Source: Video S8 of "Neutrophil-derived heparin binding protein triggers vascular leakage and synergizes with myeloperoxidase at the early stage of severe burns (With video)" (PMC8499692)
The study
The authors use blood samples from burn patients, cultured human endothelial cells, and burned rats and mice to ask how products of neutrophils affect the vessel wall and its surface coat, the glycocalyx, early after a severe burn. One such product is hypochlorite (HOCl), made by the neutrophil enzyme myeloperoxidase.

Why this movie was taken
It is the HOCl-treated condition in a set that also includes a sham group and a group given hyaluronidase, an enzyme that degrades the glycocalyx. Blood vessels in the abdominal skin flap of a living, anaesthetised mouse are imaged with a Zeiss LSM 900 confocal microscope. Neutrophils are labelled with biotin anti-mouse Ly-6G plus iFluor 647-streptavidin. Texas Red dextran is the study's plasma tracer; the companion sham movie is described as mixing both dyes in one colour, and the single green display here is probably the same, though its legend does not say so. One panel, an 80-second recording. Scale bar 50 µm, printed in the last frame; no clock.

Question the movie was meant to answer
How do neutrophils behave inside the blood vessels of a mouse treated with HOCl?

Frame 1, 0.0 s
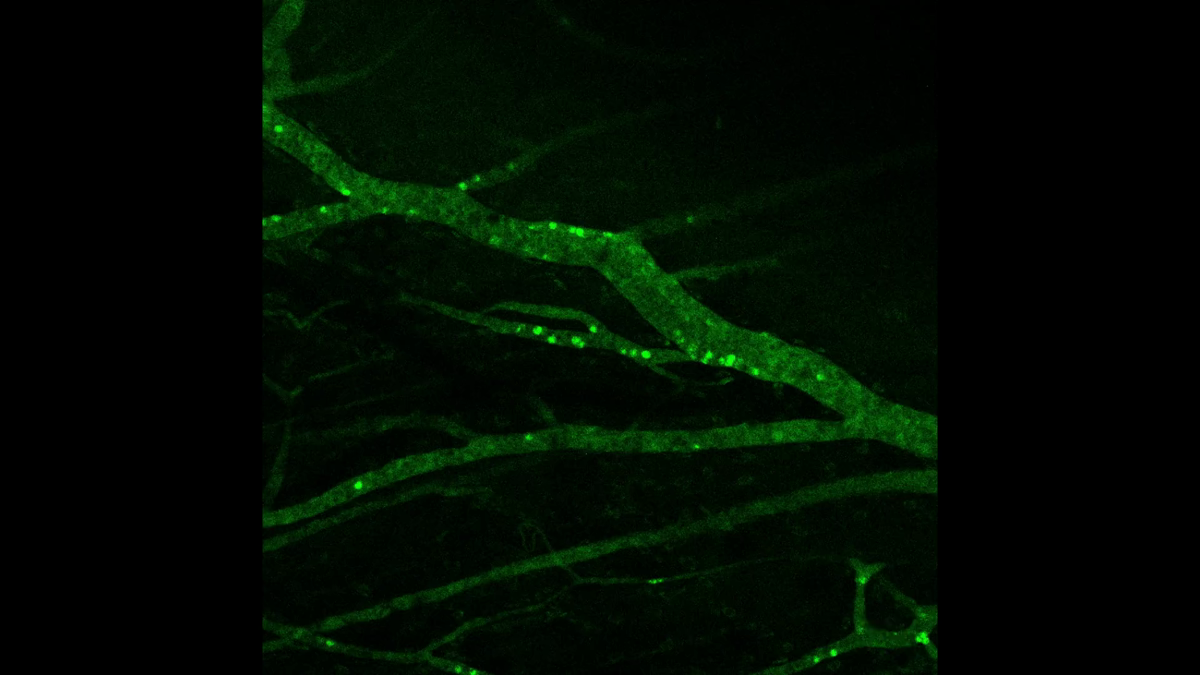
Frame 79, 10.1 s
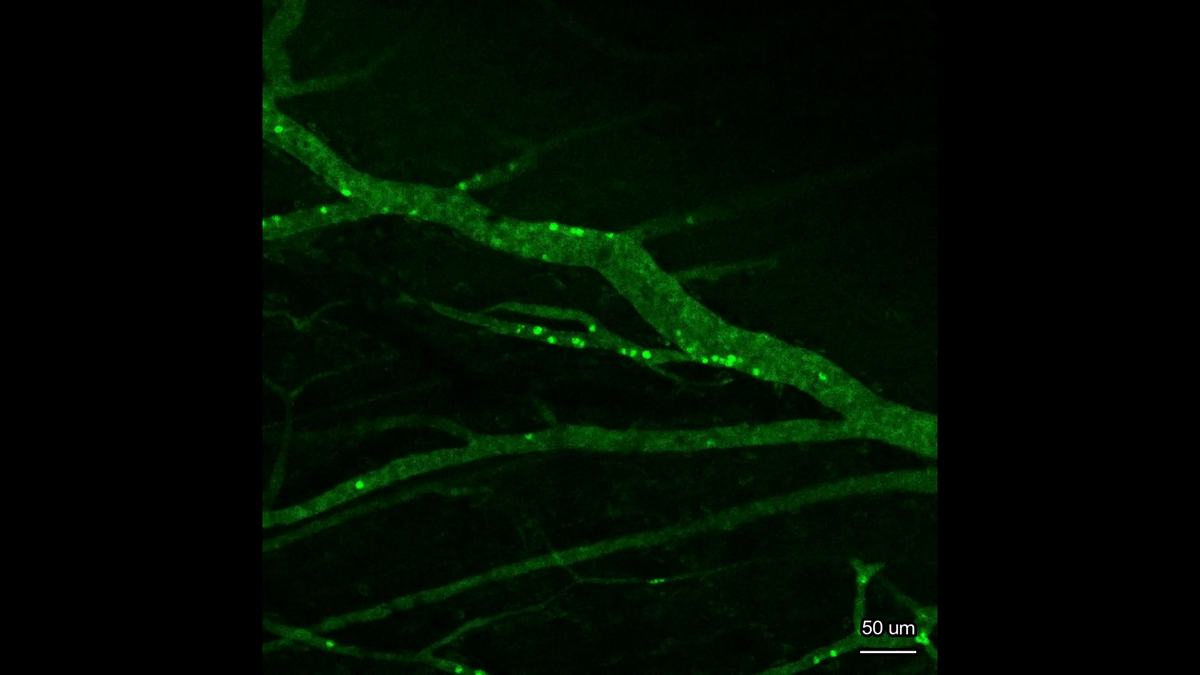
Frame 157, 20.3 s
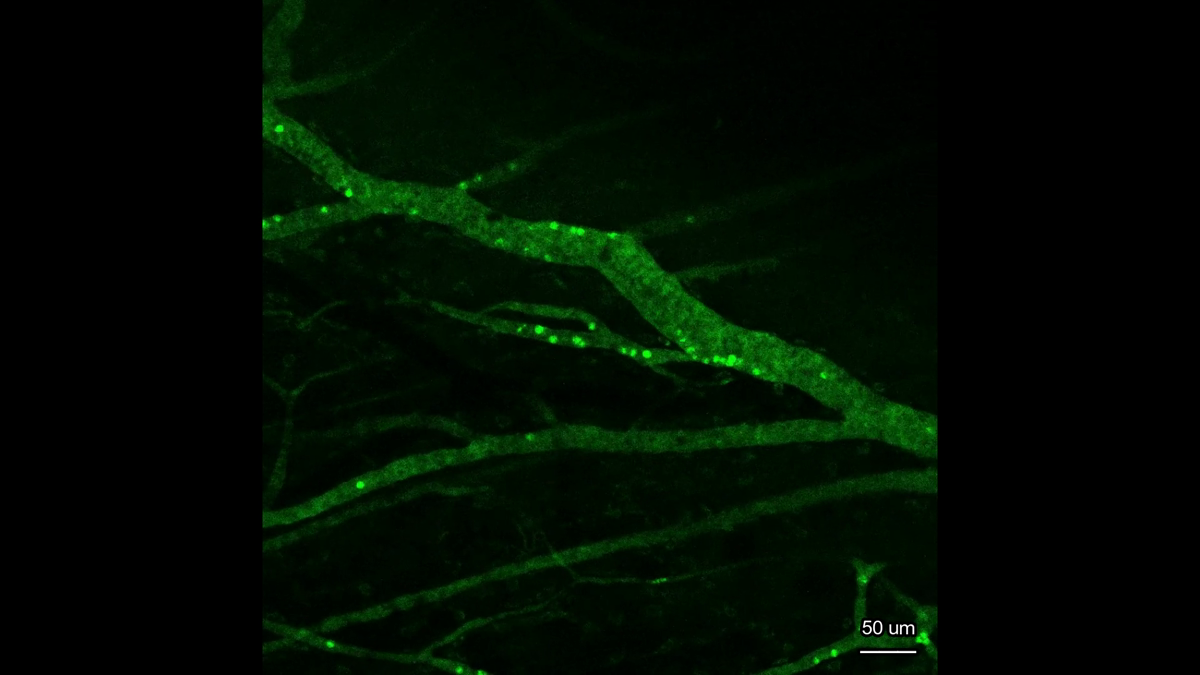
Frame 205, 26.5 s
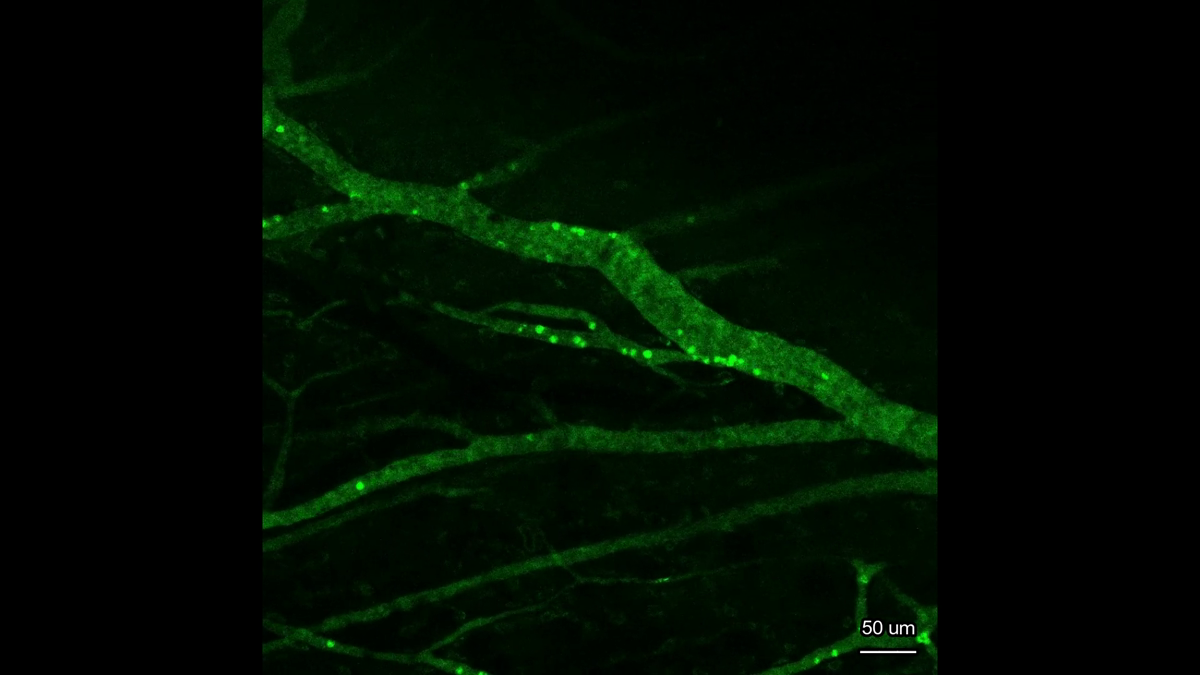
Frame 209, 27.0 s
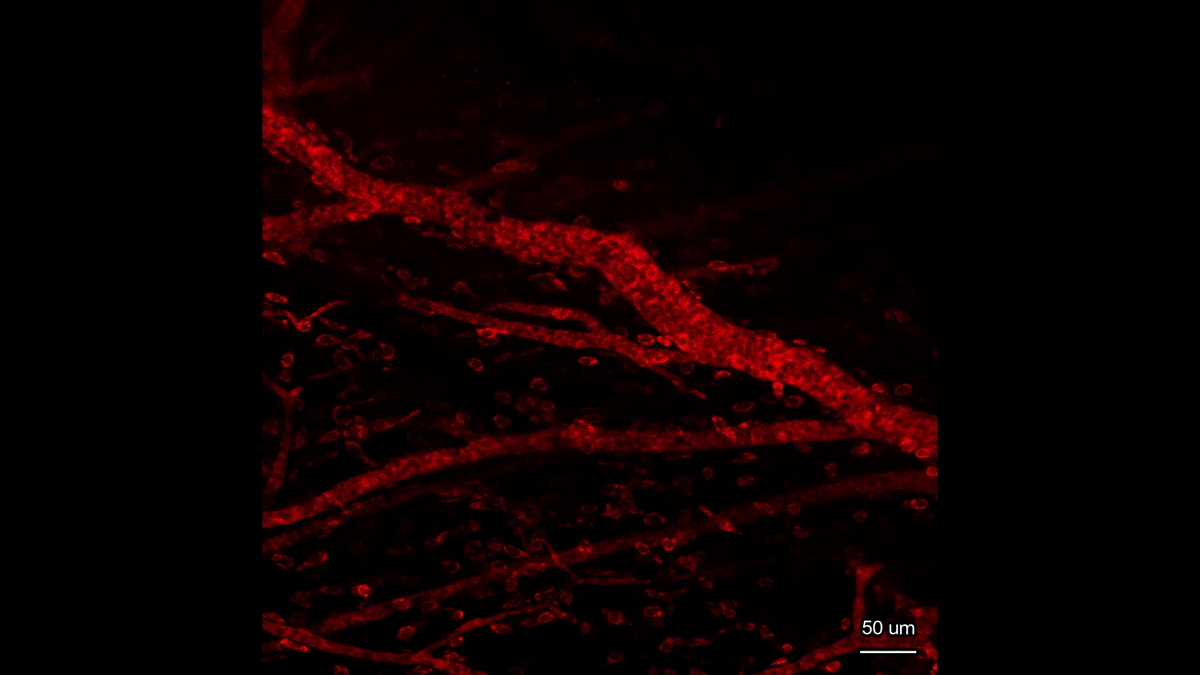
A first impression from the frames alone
HOCl gives firm retention, while the glycocalyx-degrading enzyme gives about as little retention as sham. Frames: nearly all bright Ly-6G bodies keep their places for the whole pass. The summary reports about 85% still matched 19 images later here, against about a quarter or fewer in sham and about a quarter with hyaluronidase, where many cells creep or roll. Inference: if loss of the hyaluronan coat alone caused arrest, hyaluronidase should resemble HOCl more closely. HOCl may therefore add a second step, such as endothelial activation, wider loss of heparan sulfate and its carriers, or direct neutrophil activation. Hyaluronidase would then allow contact and rolling without arrest. There is only one movie per treatment, and vessels and flow differ.

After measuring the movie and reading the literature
HOCl movie: fixed neutrophils; hyaluronidase movie: mostly moving
In one movie per treatment, 33 of 38 visible neutrophils stay put for about 37 seconds after hypochlorite, against 9 of 28 after hyaluronidase and 7 of 36 in the sham animal, although the paper calls the two treatments similar; what causes the difference is untested.

What these movies cannot do comes first. There is one movie per treatment, so cause is untested. No shear was measured, no coat component stained in these fields, and no adhesion molecule blocked.

What they can do is separate rolling from arrest, which still pictures cannot. The paper says many neutrophils adhere after HOCl and that hyaluronidase has a similar effect, and shows still panels without counts. The HOCl file is one recording repeated in three colours; taking the legends' durations, all three films run at about 2 s per image. Over the next 37 s or so, 33 of 38 visible neutrophils stay within 3.6 µm after HOCl, 7 of 36 in sham and 9 of 28 after hyaluronidase. The ordering survives changes of threshold, radius and start, and chance matching is at most 5%. Movers in the other two films creep at about 1.4-2 µm/s. So the first reader's observation is confirmed for these films.

Several measurements narrow it. Over the full 80 s only 26 of 38 HOCl cells are within 3.6 µm, though 35 are within 7 µm; the frame does not drift and several cells shift gradually, so slow creep is likely. Eight stationary cells lie in a tributary whose plasma pattern barely changes, and three more are ambiguous. Beside refreshing blood, 22 of 27 stay put. The same flow check cannot be made for hyaluronidase, which has no red channel, and a green substitute failed to discriminate. Finally, hyaluronidase matches sham in fraction only: its stationary cells per vessel area are several times sham, and it has about twice the visible neutrophils.

The inferred second HOCl step cannot be judged from this. A known alternative exists: hyaluronan is itself an adhesive ligand, and its removal lowers neutrophil adhesion but not rolling in inflamed cremaster venules. Hyaluronidase is therefore not a clean test of coat loss. It also leaves glomerular neutrophil retention unchanged. HOCl-derived chlorinated lipid activates cultured endothelium, and heparan sulfate loss can raise ICAM-1, so a second step is plausible. Yet HOCl also reduces vessel CD44 staining in the source paper (Fig 4f), and vessel choice alone could explain the contrast.

The useful result is modest: behaviour described as similar looks different in the authors' own films. Dwell times in matched, shear-measured venules from several mice, with blockade after each treatment, would decide.

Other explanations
1. Field, vessel, shear or animal difference (~40%). FOR: 1 movie per group; hyaluronidase is mainly one venule, HOCl a branched bed. AGAINST: 22/27 HOCl cells stay where red texture refreshes. Not excluded.
2. Stasis. Clear for 8, possible for 11, of 33 stationary HOCl cells. As the whole explanation ~5%. Not comparable in S9.
3. Hyaluronidase removes an adhesive ligand, so no second HOCl step is needed (~20%, may combine with others). FOR: a check. AGAINST: its stationary density is above sham; the published case is inflamed muscle.
4. Incomplete or differently timed coat loss. The 1 h interval in the Fig 5 legend is for the hyaluronidase-plus-burn group; no staining in these fields. Open.
5. Surgical or antibody priming. Visible sham cells creep at ~1.6-2 µm/s, so the preparation or Ly-6G/streptavidin label may provoke rolling in all groups. Open.
6. Repeated frames, drift or chance overlap. Rejected: checks.

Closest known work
NEAREST, opened: PMC4330908, a review reporting that removal of endothelial hyaluronan attenuates neutrophil adhesion but not rolling in inflamed cremaster venules. Same: rolling preserved with little arrest. Differs: inflamed muscle, no HOCl. Left as new: only the side-by-side contrast with HOCl, in one movie each.
PMC10909409, opened: hyaluronidase does not alter neutrophil retention in glomeruli, while coat disruption raises leukocyte interactions in other beds. Differs: glomerulus, no HOCl.
PMC7225355, opened: HOCl-derived 2-ClFALD raises adhesion molecules and neutrophil adherence in vitro; cites increased rolling and adhesion in mesentery. Differs: no hyaluronidase arm.
PMC5132265, opened: heparinase III raises ICAM-1 and adhesion under flow, in vitro.
PMC2217554, not opened (search abstract): fMLP raises adhesion while rolling falls in cremaster.
PMC8499692, opened: source paper.

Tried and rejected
Whole-field stasis in HOCl: rejected for the wide venule, kept for the tributary. Three separate HOCl recordings: rejected, one recording shown three times. Chance overlap: at most 0.05. Threshold dependence: the ordering survives. Late frame drift as cause of the drop at lag 40: rejected, <=0.1 px; gradual few-pixel creep instead. Green texture as a flow test across all movies: failed to discriminate. Hyaluronidase equal to sham: rejected for stationary density, kept for fraction. Fisher tests on cells are descriptive only, cells in one animal not being independent. No direct HOCl-against-hyaluronidase arrest study appeared in ten searches, which cover openly licensed titles and abstracts only.

